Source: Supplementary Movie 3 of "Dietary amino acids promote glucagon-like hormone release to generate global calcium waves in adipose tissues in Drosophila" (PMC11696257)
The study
The authors image calcium in the fat body of Drosophila, in living animals and in dissected tissue, and test how hormones, their receptors and downstream signalling affect it. AKH is a peptide hormone, the fly functional counterpart of glucagon; AkhR is its receptor, and Gαq is a G protein subunit that links such receptors to phospholipase C.

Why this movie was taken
To compare dissected 3rd instar larval fat bodies of three genotypes, all labelled "+Akh" (synthetic AKH in the culture medium; the moment of addition is not marked). Left: Luc-i, the control. Middle: AkhR-null mutant. Right: Gαq-i, Gαq knockdown by RNAi. The Lpp driver expresses the calcium sensor GCaMP5G in the fat body. Top row: GCaMP intensity in false colour, from blue (low) to yellow-white (high). Bottom row: the same tissue after subtracting the signal that stays constant over time, with tissue edges outlined. Clock in min:s, frames about 5 s apart, 00:00 to 06:35. Scale bar probably 500 µm (from the matching figure).

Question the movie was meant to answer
How does calcium behave over time in fat bodies of each genotype in the presence of AKH?

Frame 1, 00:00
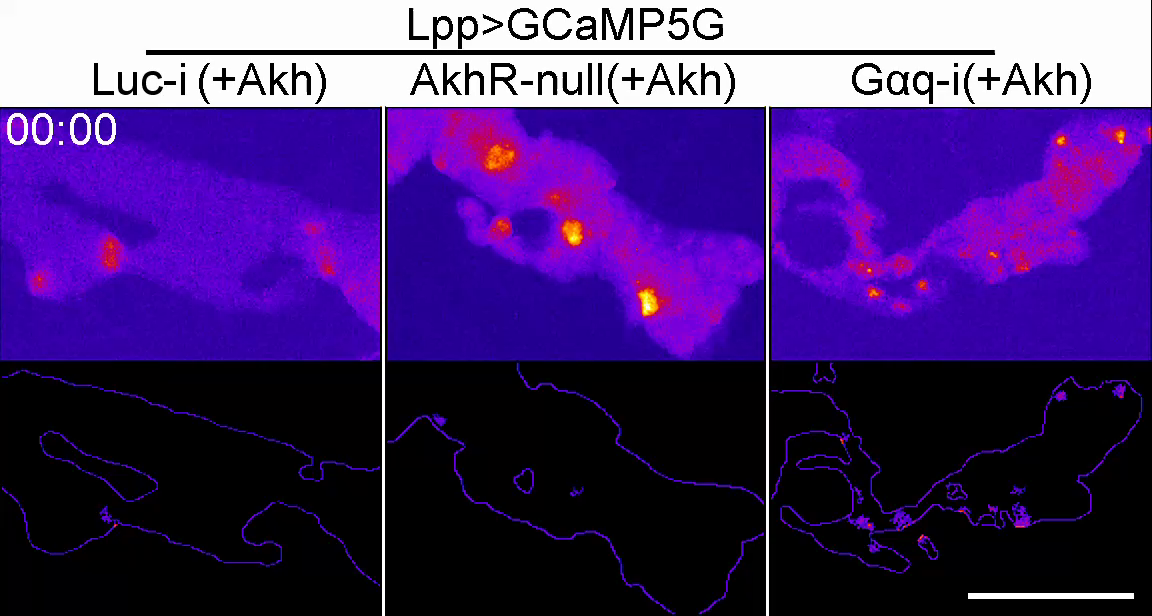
The larval fat body, the fly's counterpart of liver and adipose tissue, is a sheet of large, lipid-filled cells that store triglyceride and glycogen. In the fly, AKH from the corpora cardiaca binds AkhR on these cells. Through Gαq, the receptor can activate phospholipase C, producing IP3 that releases calcium from the ER; store-operated entry can sustain the rise, and calcium, alongside cAMP, promotes fuel mobilisation. Fat body cells are also linked by gap junctions, so a signal could pass between neighbours. With the tissue dissected away from the animal's own hormone supply and AKH given in the medium, the comparison asks whether calcium dynamics need the receptor and Gαq.

At this moment no genotype shows a tissue-wide calcium response. Control cells are mostly at low, even GCaMP signal, with a few raised spots near the margins, only one of which leaves a trace after subtraction. The AkhR-null tissue holds several very bright spots that nearly vanish on subtraction, so they are steady, perhaps damaged or calcium-loaded cells rather than hormone responders. Gαq-knockdown tissue has many small foci, and several survive subtraction, suggesting local fluctuation. The mutants' higher overall signal may reflect sensor level or display scaling, so timing and spread will be more informative than brightness.

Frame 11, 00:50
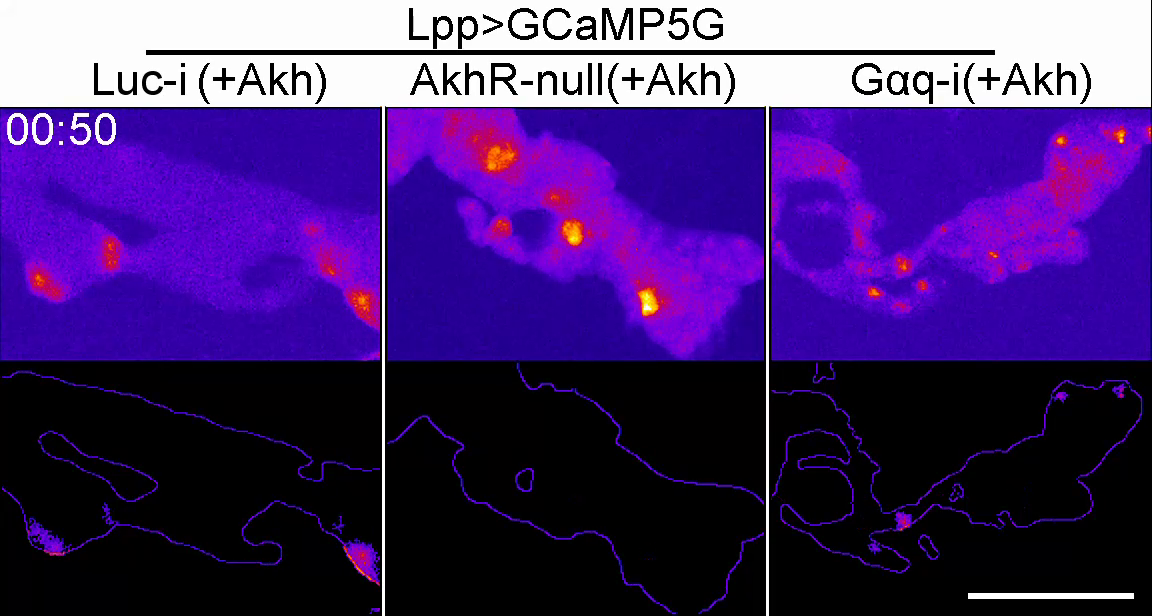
Control fat body has begun to respond locally: small groups of cells at the tissue edge are raising cytosolic calcium, each on its own schedule. One group starts by about 00:10, is strong by 00:25 and eases slightly by 00:50. A second, roughly a millimetre away, rises from about 00:30 and is still widening along the margin. Cells between them stay low, so the second probably started independently rather than receiving a wave from the first. A rise over tens of seconds fits IP3-driven ER release, perhaps prolonged by store-operated entry, with gap junctions possibly recruiting neighbours. Edge cells may be more excitable, reached first by AKH, or affected by dissection.

AkhR-null cells keep their bright spots unchanged, supporting the steady-load reading; only one faint, cell-sized flicker at the margin breaks the quiet, without spreading. In Gαq-knockdown tissue, most fluctuating foci fade while one in the narrow bridge strengthens without spreading; residual Gαq or hormone-independent activity could explain this.

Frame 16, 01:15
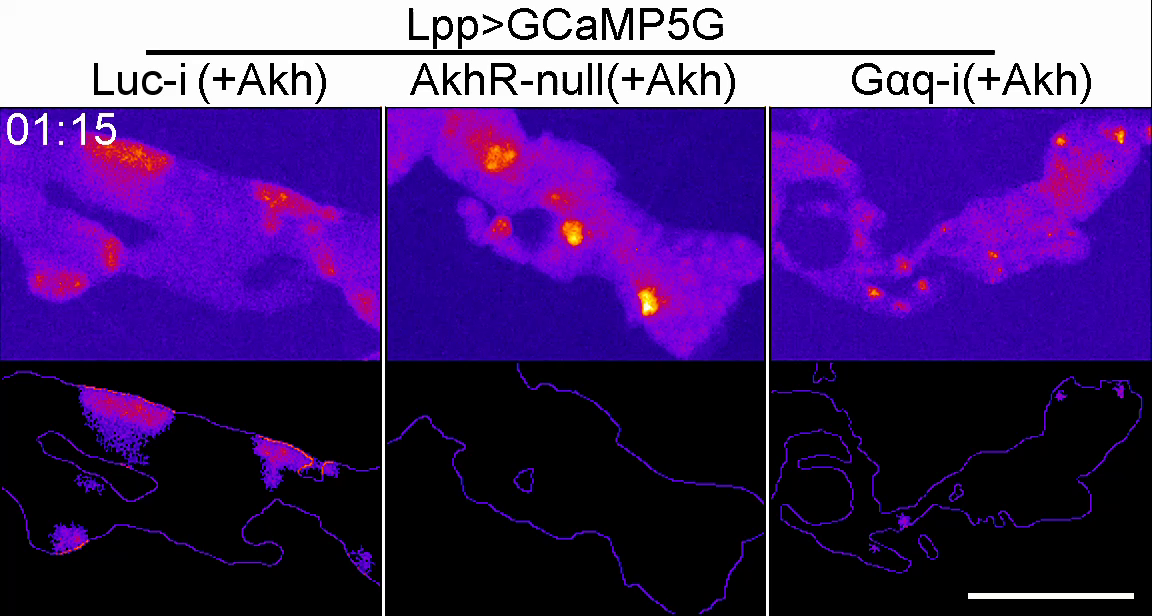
Control fat body cells are now spreading calcium activity from cell to cell instead of only flaring locally. A new group on the opposite margin rises by 01:00, and by 01:15 it has widened along the edge and pushed inward toward the slit. If the bar is 500 µm, its fronts move along the edge at roughly 5–8 µm/s, about ten times faster than the slow intercellular calcium waves of the fly wing disc (0.76 µm/s in vivo; PMC4980486). IP3 or calcium passing through gap junctions and triggering ER release in each neighbour probably drives it, though staggered responses to AKH could look similar. A further group starts at about 01:05 near the notch and also extends inward. Meanwhile the first early group subsides, and the second shifts along the bulging margin as its original cells dim, so cells clear calcium after firing, presumably through SERCA and plasma-membrane pumps.

AkhR-null cells remain static, and in Gαq-knockdown tissue the bridge focus fades without recruiting neighbours. Spread, so far, occurs only where receptor and Gαq are intact.

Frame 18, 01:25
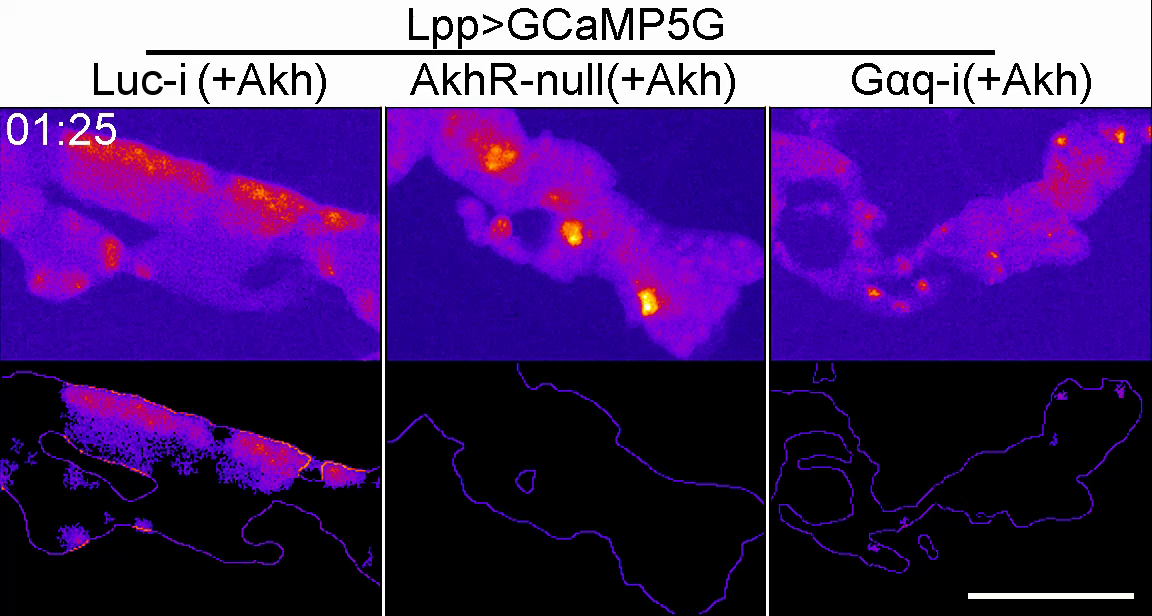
Control fat body is joining its separate calcium responses into an almost continuous band along one margin. The two active groups there advance toward each other, their facing fronts covering about 100 µm in 10 s (if the bar is 500 µm), while the older group's outer front moves about half as fast. By 01:20 cells in the quiet gap raise calcium slightly ahead of the front, and by 01:25 they have been absorbed into it. The gap cells may receive IP3 or calcium through gap junctions from both sides, or may already be near threshold from their own AkhR signalling; the early patch argues against a simple contiguous wave alone. Both groups also push further inward, and the cells across the notch strengthen.

Elsewhere in the control, a small focus starts on the opposite margin and another at the tissue's far end. The earliest group, beyond the neck, has nearly dropped out, while the group on the bulging margin stays active as it shifts, so initiation and recovery continue side by side.

AkhR-null cells stay static, and Gαq-knockdown foci only flicker, recruiting no neighbours.

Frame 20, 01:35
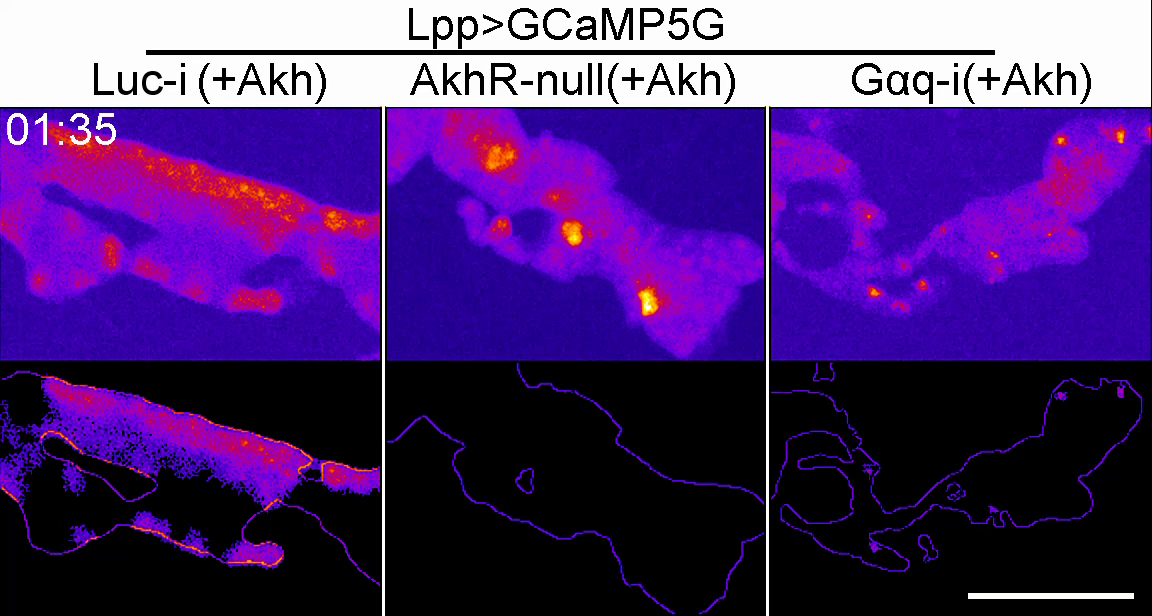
Control fat body has fused its two edge responses into one calcium band by 01:30, and the former gap cells now match their neighbours. The cells behind the meeting fronts stay high, so release and entry still outpace clearance there. The band's outer front advances about 70 µm in 10 s (if the bar is 500 µm), within the earlier speed range, while inner cells join more weakly and activity from the tissue's far end reaches the band around the slit.

The opposite margin fires separately. Cells at the lobe tip, quiet at 01:25, rise as two neighbouring patches at 01:30 and fill roughly 160 µm by 01:35. The small focus nearer the bridge also lengthens, with a patch appearing ahead of it. These patchy starts suggest cells already primed by AkhR signalling, with gap-junction coupling probably helping to recruit them. Nearby, an older group is dimming.

AkhR-null cells remain static. Gαq-knockdown tissue shows only brief, tiny foci, so AKH still fails to produce a spreading response there.

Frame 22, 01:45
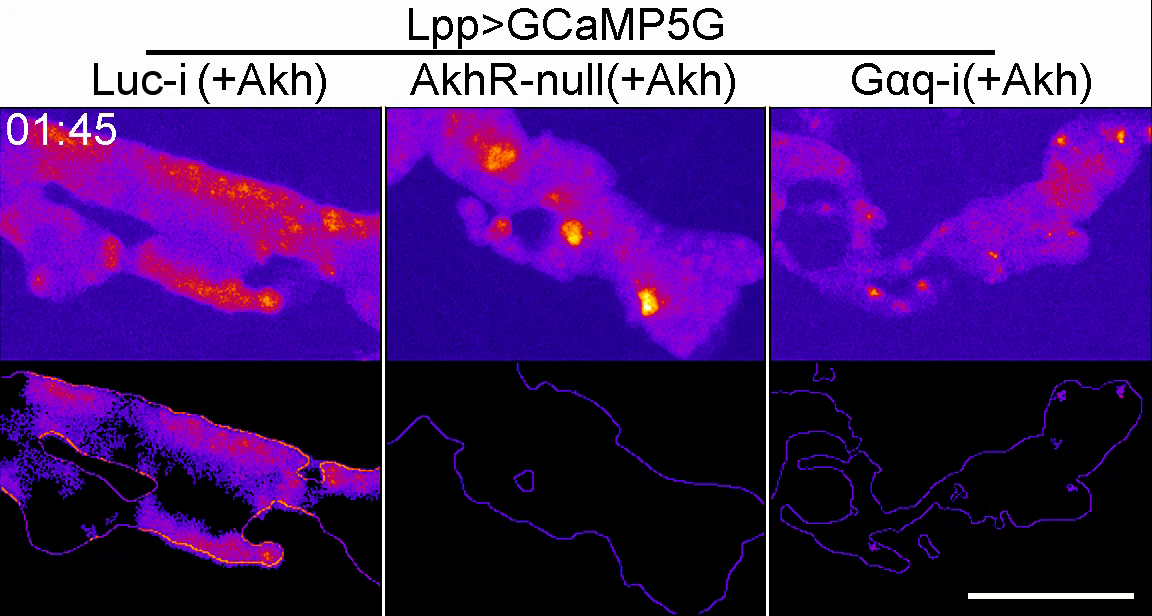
Control fat body is recruiting one margin while cells on the other begin to recover. Along the lobe margin, the separate patches join by 01:40, and by 01:45 roughly 430 µm from bridge to tip (if the bar is 500 µm) is active, brightest at the tip. The gaps, each about 50 µm, fill within 5 s from cells active on both sides. That suits gap-junction recruitment of neighbours already primed by AkhR signalling, although near-synchronous independent responses remain possible.

The long band on the opposite margin splits again as cells near its middle dim. These are the cells where this margin's response began around 01:00, not those where the fronts met, so the first to fire are the first to recover. Clearance there now exceeds release and entry, so the high phase was brief. Its outer front still advances about 60 µm in 10 s, cells beside the notch strengthen, and weak activity spreads around the slit into the adjoining tissue. Activity therefore travels, each region rising and falling in turn.

AkhR-null cells remain static, and Gαq-knockdown cells show only tiny, isolated flickers.

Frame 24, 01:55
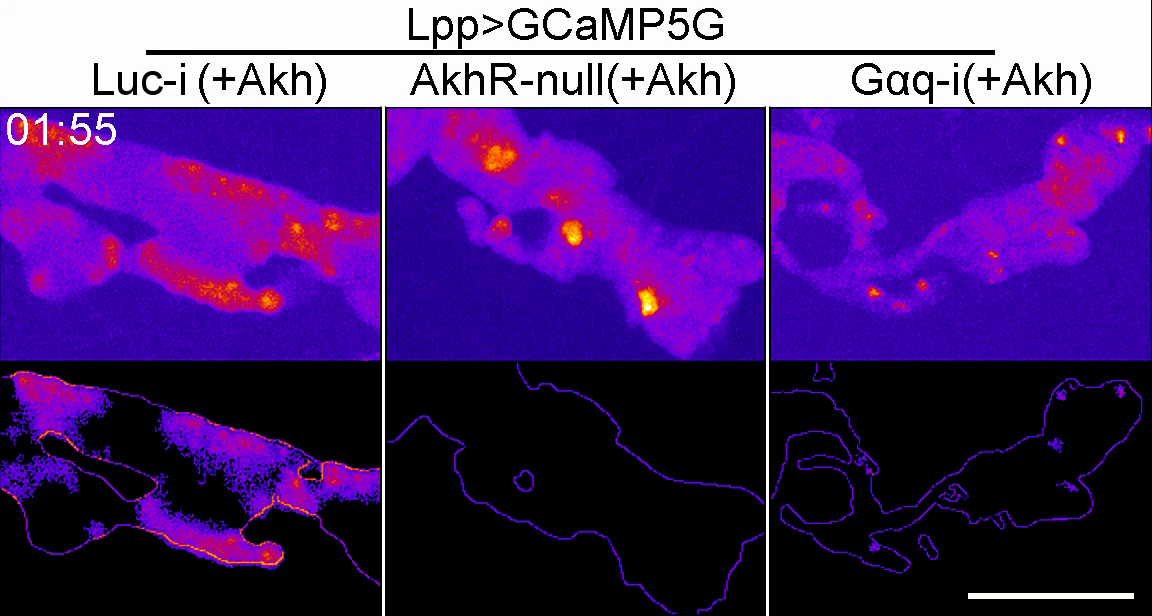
Control fat body now shows its calcium response as a moving pulse, with cells recovering behind it while those ahead keep rising. The thinning middle of the long band has cleared to baseline, leaving a gap of about 150 µm (if the bar is 500 µm). The trailing edge nearer the notch retreats about 65 µm in 10 s, close to the speed at which fronts advanced, so each cell's high phase seems to last a similar time before SERCA and plasma-membrane pumps probably win.

Meanwhile, cells in the tissue neck beside the notch brighten into a distinct focus by 01:50 and strengthen by 01:55, next to the group already active across it. The band's other half deepens toward the slit, consistent with gap-junction recruitment or later responses to AKH by inner cells. Along the lobe margin, cells stay high with no sign of recovery, so the two margins remain out of phase.

AkhR-null cells stay static, and Gαq-knockdown foci flicker without recruiting neighbours.

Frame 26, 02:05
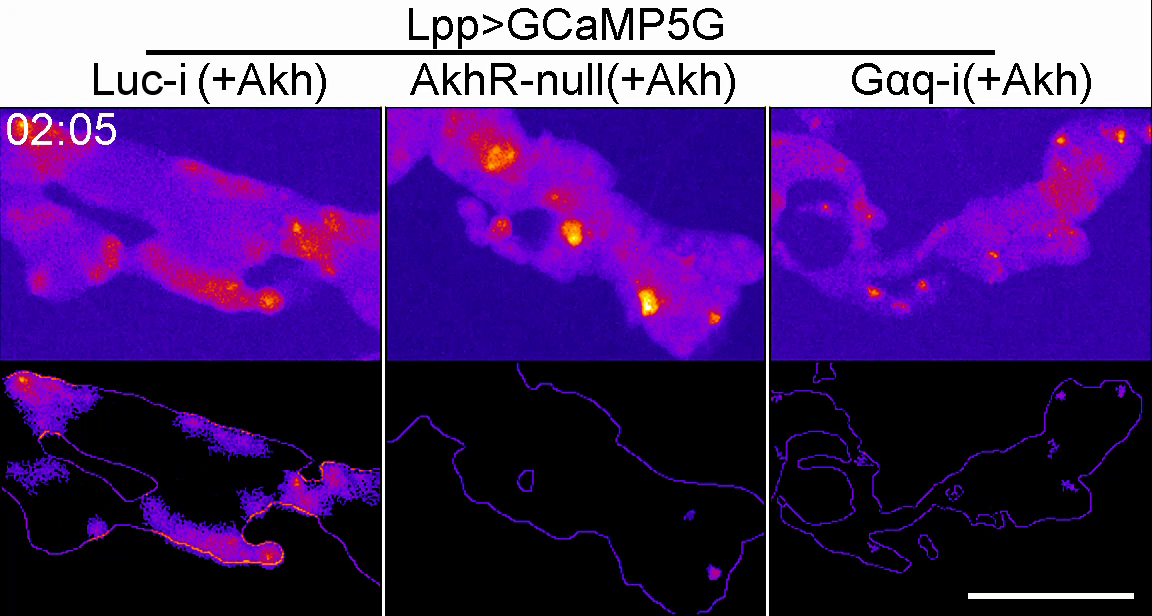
Control fat body is now clearing calcium from most of its active regions, and recovery does not simply trail the advancing front. In the band beside the notch, weakly active inner cells fall first. By 02:00 it has separated from the neck, and by 02:05 only a narrow strip of edge cells remains active. Its neck-side end retreats roughly 100 µm in 10 s (if the bar is 500 µm), faster than the opposite end. The earlier suggestion of a similar high phase in every cell therefore looks too simple: inner cells probably receive less IP3 or release less calcium, so pumps win sooner. Neck cells and the far-end corner stay high, while the lobe margin begins to dim near the bridge.

AkhR-null tissue shows its first strong new rise: one roughly cell-sized focus near the tissue end, beginning by 02:00 and strong by 02:05, with a fainter one nearby. Without AkhR, this is probably spontaneous or stress-related, and so far it recruits no neighbours. Gαq-knockdown foci still only flicker locally.

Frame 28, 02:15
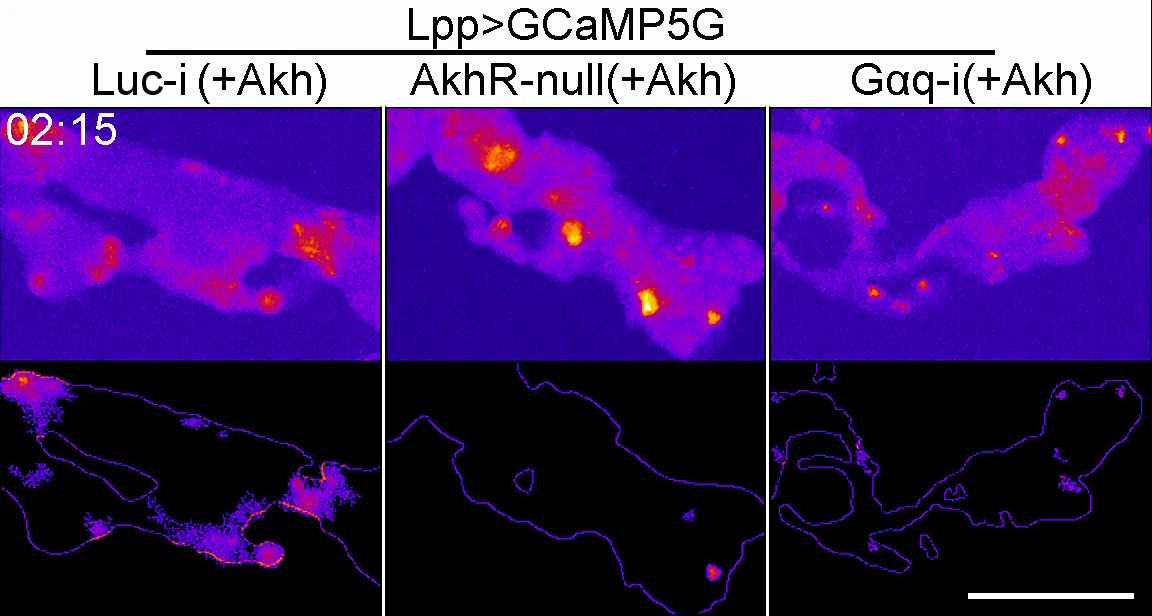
Control fat body is still clearing calcium overall, but the response persists longest in a few cores and shifts locally. The band beside the notch collapses to a few remnants at the margin by 02:15. The neck group and far-end corner shrink from their outskirts inward, fitting weaker, shorter responses in peripheral cells, where pumps probably overtake release first. Along the lobe margin, cells near the bridge dim while the tip stays high.

Between neck and lobe, a patch lining the indentation detaches from the neck and links with the lobe's activity by 02:15. Gap-junction recruitment could carry activity that way, though the lobe's own inward spread or local AkhR-driven firing would look similar.

In AkhR-null tissue, the focus near the end intensifies without widening. Calcium can therefore rise strongly in a cell without AkhR, yet that rise does not recruit neighbours. Gαq-knockdown tissue now holds two separate active patches, one in its looped end and one in its broad end, each under about 100 µm (if the bar is 500 µm) and still local.

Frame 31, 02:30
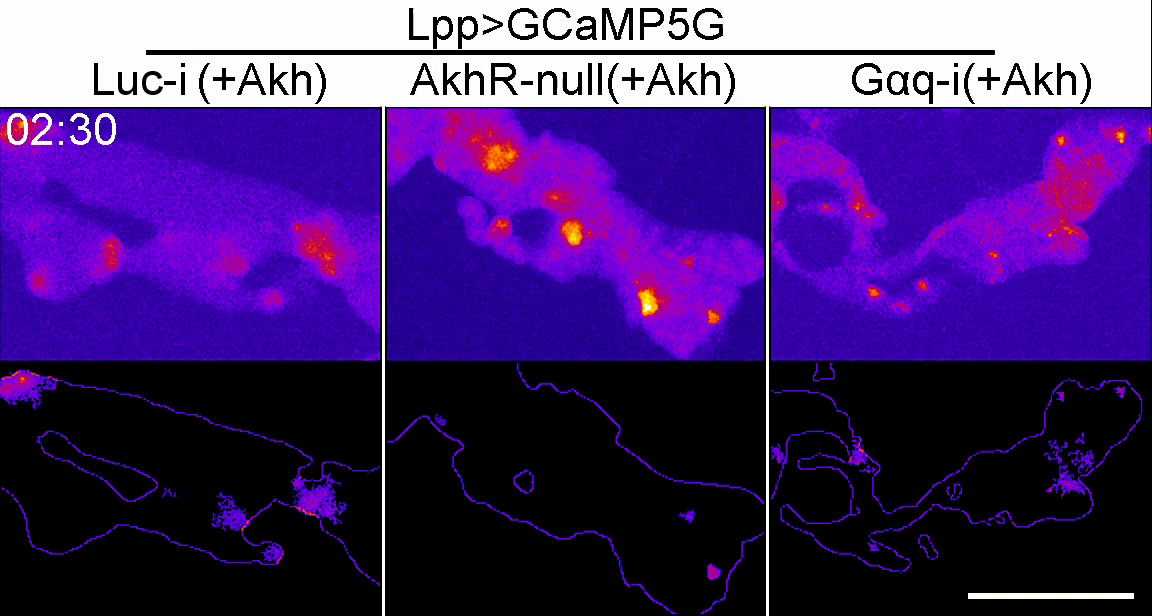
Control fat body is returning most of its cells to resting calcium, leaving only a few separate active cores. Along the lobe margin, the bridge side collapses first, losing roughly 100 µm of activity in 5 s (if the bar is 500 µm). By 02:25 only an inner patch beside the indentation and the tip remain, and the tip then fades. This retreat outpaces the earlier fronts, so adjacent cells probably fall below threshold almost together as IP3 declines, with pumps then dominating. The inner patch persists as a compact group while the margin cells around it recover, so inner cells do not always clear first, as I suggested earlier. The far-end corner and neck keep shrinking toward their cores.

In AkhR-null tissue, the end focus weakens without having spread, resembling an isolated transient. Gαq-knockdown cells now show a patchy cluster extending over about 150 µm in the broad end, while the patch in the looped end also grows, to about 120 µm. Limited recruitment therefore seems possible there, perhaps through residual Gαq, though scattered independent firing would look similar.

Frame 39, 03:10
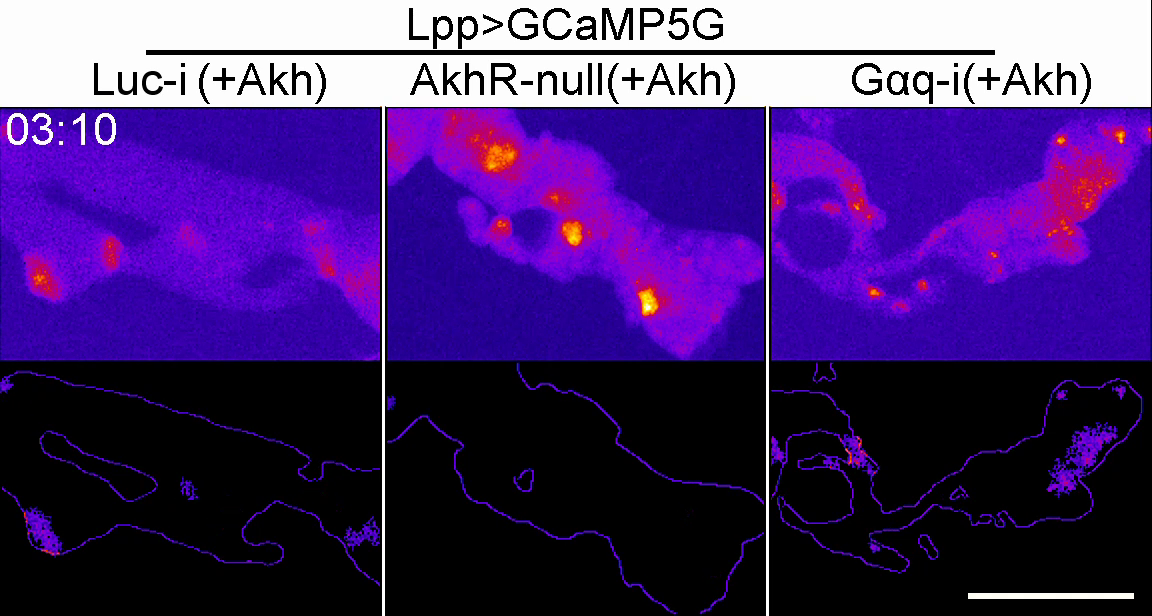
Control fat body finishes clearing its first round of calcium activity while other cells begin to respond, so the tissue stays excitable. The lobe tip falls silent by 02:45, the inner patch beside the indentation by 03:05, and the far-end corner shrinks to a trace. As the neck clears, cells in the adjoining tissue become active, consistent with gap-junction relay or later local firing. On the bulging margin, cells that held a steady raised signal start rising by 02:45–02:50; the response spreads along the edge to about 150 µm by 03:10 (if the bar is 500 µm). A small patch near the slit stays weak and confined.

In AkhR-null tissue, the end focus fades out by about 02:50 without ever recruiting neighbours.

Gαq-knockdown cells in the broad end consolidate their scattered activity into a continuous patch of roughly 270 µm, its leading side advancing toward the tissue end at about 3 µm/s, slower and dimmer than control waves. The looped end also stays active, but without moving on. Some spread therefore survives the knockdown: residual Gαq probably permits slow recruitment, though Gαq-independent activity is possible.

